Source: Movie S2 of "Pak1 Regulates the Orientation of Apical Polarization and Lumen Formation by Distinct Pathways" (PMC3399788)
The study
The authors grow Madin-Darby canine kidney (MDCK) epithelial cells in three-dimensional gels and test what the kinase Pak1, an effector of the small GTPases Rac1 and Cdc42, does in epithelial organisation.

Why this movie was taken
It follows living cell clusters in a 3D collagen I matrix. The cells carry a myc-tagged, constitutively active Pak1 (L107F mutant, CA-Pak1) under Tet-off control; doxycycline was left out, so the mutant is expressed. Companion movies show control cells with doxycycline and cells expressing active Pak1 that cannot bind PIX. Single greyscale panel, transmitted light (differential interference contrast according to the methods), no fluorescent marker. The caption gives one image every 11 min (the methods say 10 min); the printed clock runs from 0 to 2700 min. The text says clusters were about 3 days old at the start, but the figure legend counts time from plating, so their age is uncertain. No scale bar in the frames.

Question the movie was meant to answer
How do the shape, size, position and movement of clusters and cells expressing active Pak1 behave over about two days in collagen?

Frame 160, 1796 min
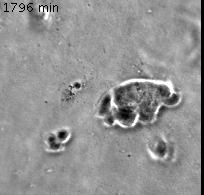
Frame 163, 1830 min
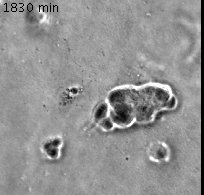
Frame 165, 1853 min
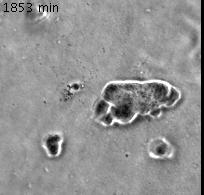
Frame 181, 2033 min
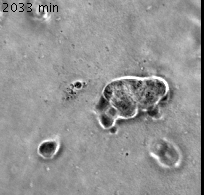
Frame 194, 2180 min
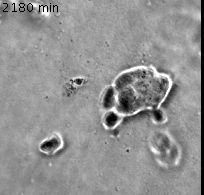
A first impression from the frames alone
Cells sort into a continuous-edged bulk and rounded outsiders that wrap it without joining. From about 1774 min the bulk often has a continuous bright boundary, while dark rounded cells line its rear as a strip or a file of two or three. Other cells sit below and outside the front. They touch the bulk for many hours yet rarely flatten into it. Inference: this resembles sorting of two populations with different adhesion or cortical tension, perhaps from uneven Tet-off expression of active Pak1. Basal extrusion is an alternative. It matters because the disorder may be partly non-cell-autonomous: a few cells could set the whole cluster's shape.

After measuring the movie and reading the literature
Rounded cells cling outside a smooth-edged cell cluster
In one cluster of kidney cells carrying an over-active kinase, three rounded cells sit for hours against the outside; one was seen to bud from the cluster and one to divide in place, and nothing in the film marks them as a second kind of cell.

No test in this movie can say whether the outside cells differ from the rest: there is no marker, one focal plane and one CA-Pak1 cluster. With that said first, here is what is seen.

Late in the movie a compact cluster of MDCK cells carrying active Pak1 has rounded cells pressed against its outside. From about 1700 min, cells border its left side, and another hangs from its lower right edge from about 1830 min. A dark cell was found at the lower-left position in 78 of 79 frames, at the lower-right in 67 of 67, though identity is not proven.

The claim of a continuous bulk edge fits one of three positions. Against a free edge (242 grey levels) and the bulk interior (141), the boundary is bright for the upper-left cell in 8 of 12 frames (median 207), for the lower-left in 5 of 12 (177) and for the lower-right in 0 of 11 (132). The upper-left result counts for real separation. Darkness does not mark outsiders: a rounded cell inside the bulk outline is as dark at frames 158-170.

Origin was seen for one of three: the lower-right cell grows as a bud. The file of three comes from one apparent division between frames 198 and 199 of a cell already outside. Three outside cells or lobes later lie within the bulk outline, but none is proven to have joined, because overlap looks the same. So neither joining nor 'without joining' is established. There is no wrapping: the top edge stays free.

The control is a smooth sphere. The PIX-blind mutant puts out one rounded lobe and later shows one smooth body.

The paper gives the simplest account. It describes rounded, dynamic, podocalyxin-rich cells that protrude and later detach, poor in beta1 integrin on protruding faces, with raised RhoA activity and lost focal adhesions. Figures 1E and 2B' show the same arrangement, fixed. Fig 4B ends at 1740 min. E-cadherin and beta-catenin are said not to be directly affected and lines were ring-cloned, which makes an adhesion mosaic less likely without excluding it. Sorting studies use labelled mixtures.

I hold at about 60% that this is the reported protrusion, continued. Against it, no outsider was seen to leave the cluster after frame 158, and two origins were not seen. What is left as new is small: attachment for hours and one division outside, in one cluster. Its cause is untested. Myc and podocalyxin staining with a z-stack would settle it.

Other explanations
1) Sorting of two stable populations by adhesion or cortical tension, from uneven CA-Pak1 expression (first reader). FOR: upper-left interface above the interior range in 8 of 12 frames; persistence for hours. AGAINST: no marker; ring-cloned lines (does not exclude uneven expression); E-cadherin (data not shown) and beta-catenin reported not directly affected; no envelope; an equally dark cell inside the outline; 1 of 3 buds from the bulk. Needs myc staining or a mosaic: not run. About 10%.
2) Live basal extrusion or mitotic budding as a distinct mechanism. FOR: live outside cells, one divides. AGAINST: the one division is in a cell already outside; no ring visible. Overlaps with the preferred reading and cannot be separated without markers. About 15%.
3) Focus or projection: outsiders belong to one continuous layer. FOR: single plane; lower-right cell has no bright boundary (0 of 11); cells come from beneath the bulk. AGAINST: the upper-left cell has a full outline in profile at frames 187-200. Needs a z-stack: not available. About 12%, mainly for the lower-right cell.
4) Dying cells. FOR: dark, rounded; fragments at the lower-left tip (181-199) and a broken look at 224. AGAINST: a clean division at 198-199 and presence to the end. About 3%.

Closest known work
PMC3399788 (source, opened) is nearest: same line and movie; reports protruding, podocalyxin-rich cells and detachment. Left as new: attachment for hours after the printed montage ends and one division of an outside cell, in one cluster. PMC6030118 (passages opened): NLP or CEP131 excess makes cells leave MDCK cysts basally, and it recounts non-cell-autonomous budding of live mitotic cells; same cell line and outward exit, different trigger, extrusion mainly of damaged or dying cells. PMC3925315 (passages opened): E-cadherin-null ES cells envelop wild type, and differentiated cells sort to the surface, which its authors attribute to apical polarity; labelled mixtures, unlike this movie. PMC6224566 (opening only): Src cells use a pseudo-cytokinetic ring to extrude in zebrafish. PMC6548300 (opening only): RasV12 cells segregate from normal neighbours by EphA2 repulsion.

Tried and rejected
Automatic bulk mask for boundary contrast: it took in the bright halo, so the interior reference was inflated. By that measure outsider interfaces exceeded the reference in only 5% (lower-left), 19% (upper-left) and 0% (lower-right) of frames. Replaced by hand-drawn polygons with free-edge and interior controls; both measures agree that the lower-right boundary is not bright. Polygons were drawn by eye by one observer. Darkness as a marker of a second population: rejected. Two hand-guessed bulk-blob points (frames 136, 147) read 101 and 165, so they do not support dark cells at those points, and are not used. Tracking identity through the bulk tip at 136-150: not possible in one plane. Literature searches gave no closer match.

